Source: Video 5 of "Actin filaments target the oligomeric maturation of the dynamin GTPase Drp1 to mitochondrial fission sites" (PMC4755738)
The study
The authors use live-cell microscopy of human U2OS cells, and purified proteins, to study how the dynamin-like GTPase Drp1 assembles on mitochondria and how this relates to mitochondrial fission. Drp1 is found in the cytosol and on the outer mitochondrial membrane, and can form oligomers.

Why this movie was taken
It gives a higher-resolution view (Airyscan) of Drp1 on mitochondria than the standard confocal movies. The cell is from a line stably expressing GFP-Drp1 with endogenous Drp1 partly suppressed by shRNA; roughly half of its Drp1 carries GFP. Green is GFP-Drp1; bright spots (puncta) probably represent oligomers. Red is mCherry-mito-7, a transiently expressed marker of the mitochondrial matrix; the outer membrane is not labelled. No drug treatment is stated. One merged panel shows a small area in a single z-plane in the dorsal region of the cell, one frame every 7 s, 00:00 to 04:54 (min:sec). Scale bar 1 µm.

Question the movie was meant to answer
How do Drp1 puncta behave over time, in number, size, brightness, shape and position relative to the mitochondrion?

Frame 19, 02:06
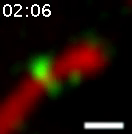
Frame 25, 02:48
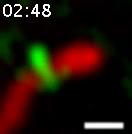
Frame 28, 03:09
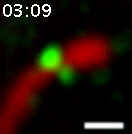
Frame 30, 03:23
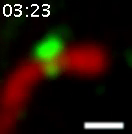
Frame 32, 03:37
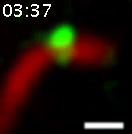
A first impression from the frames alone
A large Drp1 assembly occupies one neck for about three minutes, with one reversible matrix dip and no visible division. Seen: after the probable merger at 01:45, bright Drp1 stays at the neck until 04:54. The matrix beneath it dips deepest at 02:48, when the Drp1 bar is longest, then recovers by 03:02. Established: many mitochondrial Drp1 puncta are non-productive. What is unusual here is that this one is large, two-sided and bridged, so size and apparent wrapping do not predict prompt division. Inference: it may lack a closed collar, a trigger from ER or actin, or normal GTPase cycling because of the tag; 02:48 could be an attempted constriction that relaxed.

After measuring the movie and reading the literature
Drp1 clump persists at one neck without division
In one mitochondrion, a clump of the division protein Drp1 stays at a narrowed point for about four minutes without a visible cut, which the source paper already reports as the usual outcome, and one brief fading of the neck is too ambiguous to call a failed squeeze.

Drp1 gathers on mitochondria and can squeeze them apart. The first reader saw a large Drp1 clump hold one neck for three minutes, with one reversible fading and no cut. Everything below concerns one site in one cell. The tests that would settle the cause (volume imaging, matrix photobleaching, membrane, ER and actin labels, longer imaging) cannot be run on this movie.

What is seen. In 35 of 35 frames from 00:56 to 04:54 the dominant Drp1 spot lies at the neck, so occupancy predates the merger at 01:45. Its position follows the matrix minimum, and its signal is still rising at the end. The brightest point moves up to 0.64 um between frames, so a single continuous structure is inferred. Two lobes appear mostly after 03:09 (15 of 16 frames, against 2 of 12 before). From 01:45 the matrix link never falls below 0.54 of its dimmer flank; in the single positive control, Video 2, it falls to 0.18 and then below 0.1 at division.

The 02:48 fading is a real pixel change: 0.55 against a median of 0.79, independent of blur. Several results weaken its meaning. It is mainly one frame and only 2.8 MAD out on integrated red. The neck reads 0.61 at 00:56, and Video 3 gives 0.60 and 0.56 with recovery under another persistent clump. The Drp1 object is longer at 04:19 and 04:26. Measured width does not shrink. Video 2 reads 0.40-0.48 while undivided in its first frames. I prefer ordinary movement through one focal plane, but this too is unproven: a brighter tip accompanies a weaker link (p=0.007), while edge sharpness and flank mismatch do not.

What is known. The paper states that a stable oligomer does not forcibly lead to fission; 6.3% of bright puncta divide in ten minutes. Its figures show Drp1 across narrowed, undivided tubes and constriction sites that do not divide. So persistence without prompt division is not unusual. One productive event in Figure 3D took nearly four minutes, so even 'non-productive' is provisional here. Figure 2C stops at 147 s and omits the dip.

Tag effects (PMC7479153), reversible matrix constriction (PMC5472732) and missing actin or ER triggers are possible causes; none was tested. What remains as new is one ambiguous fading at one neck. The finding is ordinary.

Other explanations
1) Attempted constriction that relaxed (about 0.25 for the dip). For: lowest of 28 frames, blur-independent, weak shoulders at frames 24 and 26. Against: width does not shrink, Drp1 is not longest or brightest then, similar dips occur elsewhere. Mechanism untested.
2) Matrix-only constriction of CoMIC type (about 0.1 for the dip): reversible matrix narrowing is published. Against: no bead series; integrated tip red does not rise at frame 25 (174 vs 197 before and 194 after). No membrane pair labelled.
3) GFP or codec bleed (<0.05): green at the neck does not predict the ratio (rho -0.20, p=0.30).
4) Division already complete with ends held together (about 0.1): matrix dye cannot exclude it; ends stay together over 2 min, unlike Video 2.
5) GFP tag stabilising the clump (contributory, about 0.3, compatible with the best explanation): PMC7479153; untested here.
6) Missing ER/actin trigger: consistent with the paper's model and Fig 6-figure supplement 4, where 2 of 3 sites do not divide; untested at this site.

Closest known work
PMC4755738 (source, opened; nearest): same large stable Drp1, maintained constriction, no division, with statistics. Left over: one transient matrix dip in one movie, unexplained. PMC5472732 (opened at passages): spontaneous, repetitive, reversible matrix constriction in neurons and 293T, HeLa and HepG2 cells; differs in beads with bulging and enhancement by dominant-negative Drp1, not one long-lived Drp1 clump. PMC7479153 (opened at passages): GFP-Drp1 puncta resist disassembly and some are likely trapped and non-productive, mainly in Drp1-null cells; here about half the Drp1 is native. PMC12215465 (abstract opening only, not opened): stable Dnm1 constrictions in yeast without ER contact. Searches for fission 'reversals' found no closer paper.

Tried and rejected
Bar length sets neck depth: no (rho -0.18, p=0.30). Drp1 amount at the site predicts the ratio: no (rho 0.22, p=0.19). Green bleed: no. Blur or tracing artefact: no, the path-free connectivity measure agrees. Frozen or repeated frames: none. Tilt shown by edge sharpness or flank mismatch: not established (p=0.43, 0.50, 0.52). Narrowing shown by apparent width: no. 'One' dip: rejected by frame 9.

